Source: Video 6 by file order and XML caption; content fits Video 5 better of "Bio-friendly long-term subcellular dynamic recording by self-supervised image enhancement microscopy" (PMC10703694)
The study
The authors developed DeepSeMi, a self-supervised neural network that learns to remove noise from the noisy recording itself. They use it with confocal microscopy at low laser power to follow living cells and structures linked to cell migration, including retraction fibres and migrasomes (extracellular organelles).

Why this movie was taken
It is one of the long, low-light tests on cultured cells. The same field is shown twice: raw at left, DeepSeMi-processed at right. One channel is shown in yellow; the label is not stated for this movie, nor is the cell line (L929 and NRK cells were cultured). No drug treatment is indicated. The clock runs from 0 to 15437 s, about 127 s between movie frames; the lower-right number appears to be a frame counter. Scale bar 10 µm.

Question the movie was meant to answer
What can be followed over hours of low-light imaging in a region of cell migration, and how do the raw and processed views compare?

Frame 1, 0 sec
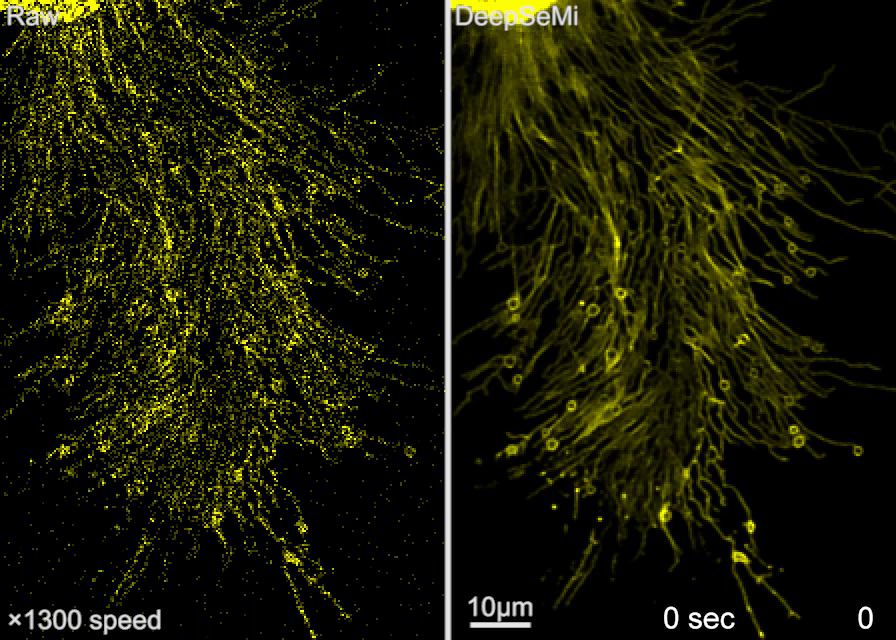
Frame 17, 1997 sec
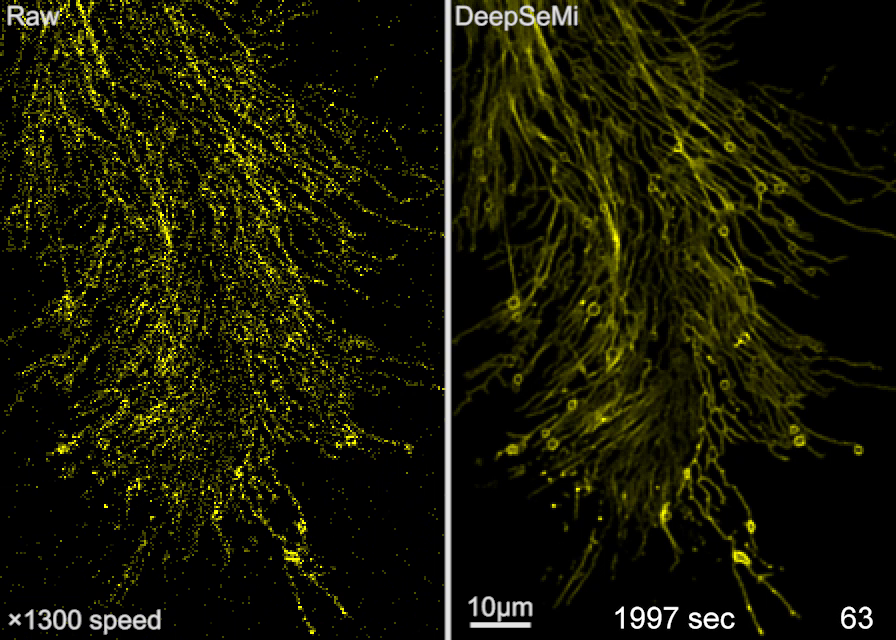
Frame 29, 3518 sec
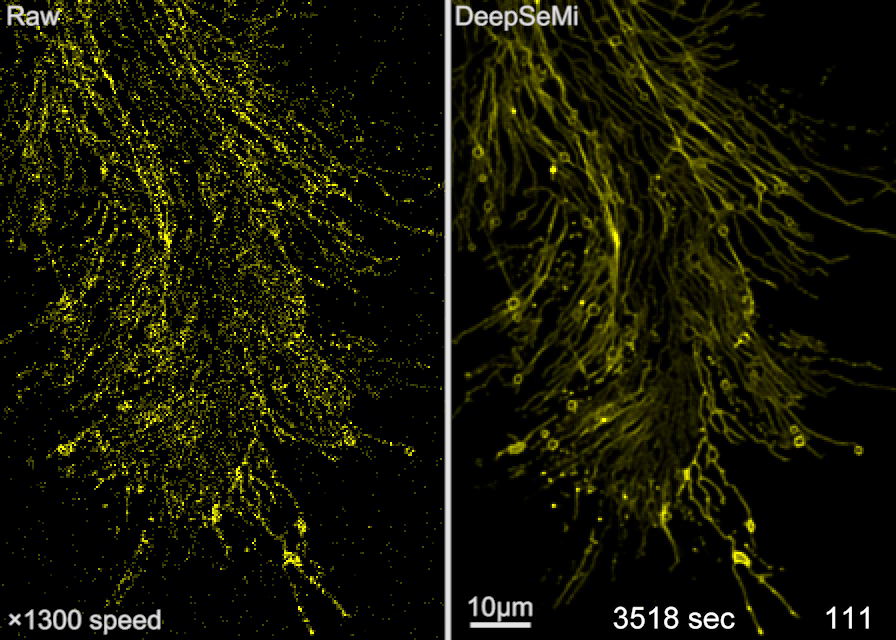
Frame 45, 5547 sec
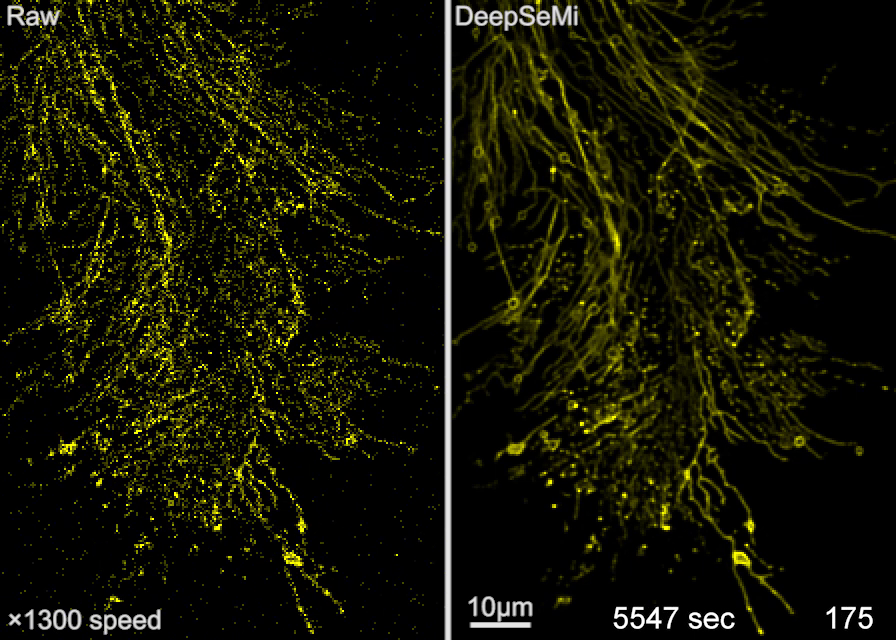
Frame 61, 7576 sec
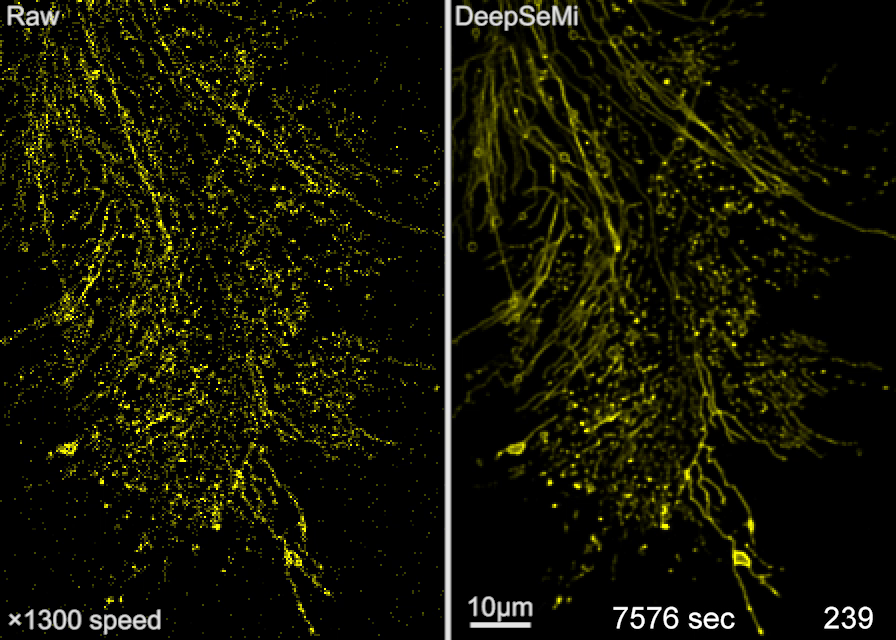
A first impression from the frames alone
One migrasome-like swelling enlarges while its neighbour on the same strand shrinks, as in coarsening of connected vesicles. Seen: the upper swelling shrinks away by about 9600 s while the lower one keeps enlarging, roughly doubling in area and raw signal by the end, long after the parent cell left view. Known: vesicles joined by a fluid membrane tube can exchange membrane and lumen, and the larger can grow at the expense of the smaller. Inference: an extracellular organelle may keep growing without its parent cell by drawing on neighbours through the fibre. The transfer itself is not seen, and membrane could also come from a shortening prong or from outside the field.

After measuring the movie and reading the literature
One abandoned swelling grows while another flattens
In a patch of membrane threads left behind by a departed cell, one swelling grew steadily for four hours while a smaller one flattened and a nearby thread shortened, but the gains and losses did not match in time, so feeding of one swelling by the other is not shown.

The field is a fan of retraction fibres whose parent cell leaves the view within the first frames. At its far tip a small branched remnant survives for four hours while much of the fan breaks into beads. The lower swelling sits where three fibres meet; the upper sits on a single fibre.

The opposite fates are real in the raw panel, for this one pair. The lower swelling gains 41% in raw signal and 51-71% in area, less than the reported doubling. The upper is steady for about two hours and flattens around 144 min. The right prong retracts, with its main loss near 114 min. Drift is at most 0.1 px and no frames repeat. A slow height change cannot be excluded, and neighbouring strands also brighten by 17-37%.

The inference that one swelling feeds the other fails the tests available. The two are on separate branches with a dark gap between them. The lower swelling climbs almost linearly from the first frame, before either loss begins. It gains no more during the losses than its own trend predicts. A regression puts 0.18 +- 0.18 of the upper's loss and -0.04 +- 0.14 of the prong's loss into the lower swelling, which excludes prompt full transfer but not a small or delayed share. Of 15 other swellings, 14 lost signal and one grew, so a shrinking neighbour is the rule here, although breaking fibres inflate that count.

One measurement leans the other way. From frame 29 the remnant's total is flat, -0.20 +- 0.48% per hour, while its parts change by up to 47%. This allows slow redistribution buffered by the strands. It is not proof: 10 of 41 field tiles are within 2% per hour, the total rose during the first hour, and a second remnant was not flat. That second swelling did grow as a side branch vanished.

Neither of two other movies showed a pair, by eye only. All six main figures were viewed. Fig. 4 plots growth, plateau and rupture of migrasomes, not linked gain and loss; supplementary figures were unavailable. Migrasomes that grow or shrink back side by side are known (PMC9950420), and arm bulges giving way to junction bulges are known in vitro (PMC11900186).

What is seen is ordinary: growth at a junction and loss on an arm. Membrane flow between them is untested. Bleaching or photoactivation with a lumen dye and z-stacks would decide.

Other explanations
1. Slow redistribution within the remnant, buffered by the strands, from prong and arm bulge to junction swelling: about 25%. For: flat total after the first hour; junction versus arm geometry matches an in vitro precedent (PMC11900186); a second multi-fibre swelling at (64,450) grew as a side branch disappeared, with no shrinking partner seen (1 case). Against: no matched timing; regression shares consistent with zero; the total rose in frames 1-28 (5.8 +- 2.7% per h), so the pool was not closed then; the left remnant total was not flat (-2.4 +- 0.8% per h).
2. Direct pairwise coarsening with the upper swelling as main source of the lower's growth: about 5%. Against: growth precedes the loss, dark gap, 35 um visible route, share 0.18 +- 0.18, and the upper's total loss (7.6k) is below half the lower's gain (15.9k).
3. Supply from upstream or a slow label/intensity rise: about 10%. For: strands and left prong brighten too. Against: total flat after frame 29.
4. Focus or height change, display or denoiser artefact: about 5%. Against: seen in raw sums, drift <=0.1 px, nearby strands stay sharp.

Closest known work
Nearest: PMC11900186 (opened, passages read). In a tubule junction pulled from a plasma-membrane vesicle, arm bulges shrink, move toward and merge with the junction bulge, and theory favours a bulge only at the junction. Same: junction swelling persists, arm bulge lost. Differs: abrupt tension rise in vitro, much faster, and the bulge travels and merges; here it flattens in place.
PMC9950420 (opened, passages read): some migrasomes grow and shrink back while others grow and stay, linked to TSPAN4 enrichment. Same: opposite fates on fibres. Differs: the passages read give no signal budget.
PMC7617726, PMC11473597 (opened, passages read): reviews; unstable premigrasomes shrink back; migrasomes need hours to develop at fibre junctions or tips; broken fibres pearl into retractosomes.
PMC3879231, PMC3211838, PMC7441142: seen only as search openings.
Left as new: only a measured signal budget of one such pair on a cell-free remnant, with no demonstrated transfer.

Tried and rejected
Doubling of area and signal (+41% raw signal, +51 to +71% area). Direct bridge (dark gap). Step in the lower swelling at either loss (none beyond trend). Frame-level anticorrelation (within null). Prompt transfer regression (shares consistent with zero). Flat total as proof of a closed pool (10 of 41 tiles are similarly flat). Global gain change (dots). Drift and repeats. Correction: my first report said 13 of 15 swellings lost signal; the tested count is 14 of 15. Its statement that losses of 19.8k compare with gains of 27.1k also showed the budget does not close over the whole movie. Some 0.5-contour areas returned zero because the labelled pixel fell in the dim centre; ignored.

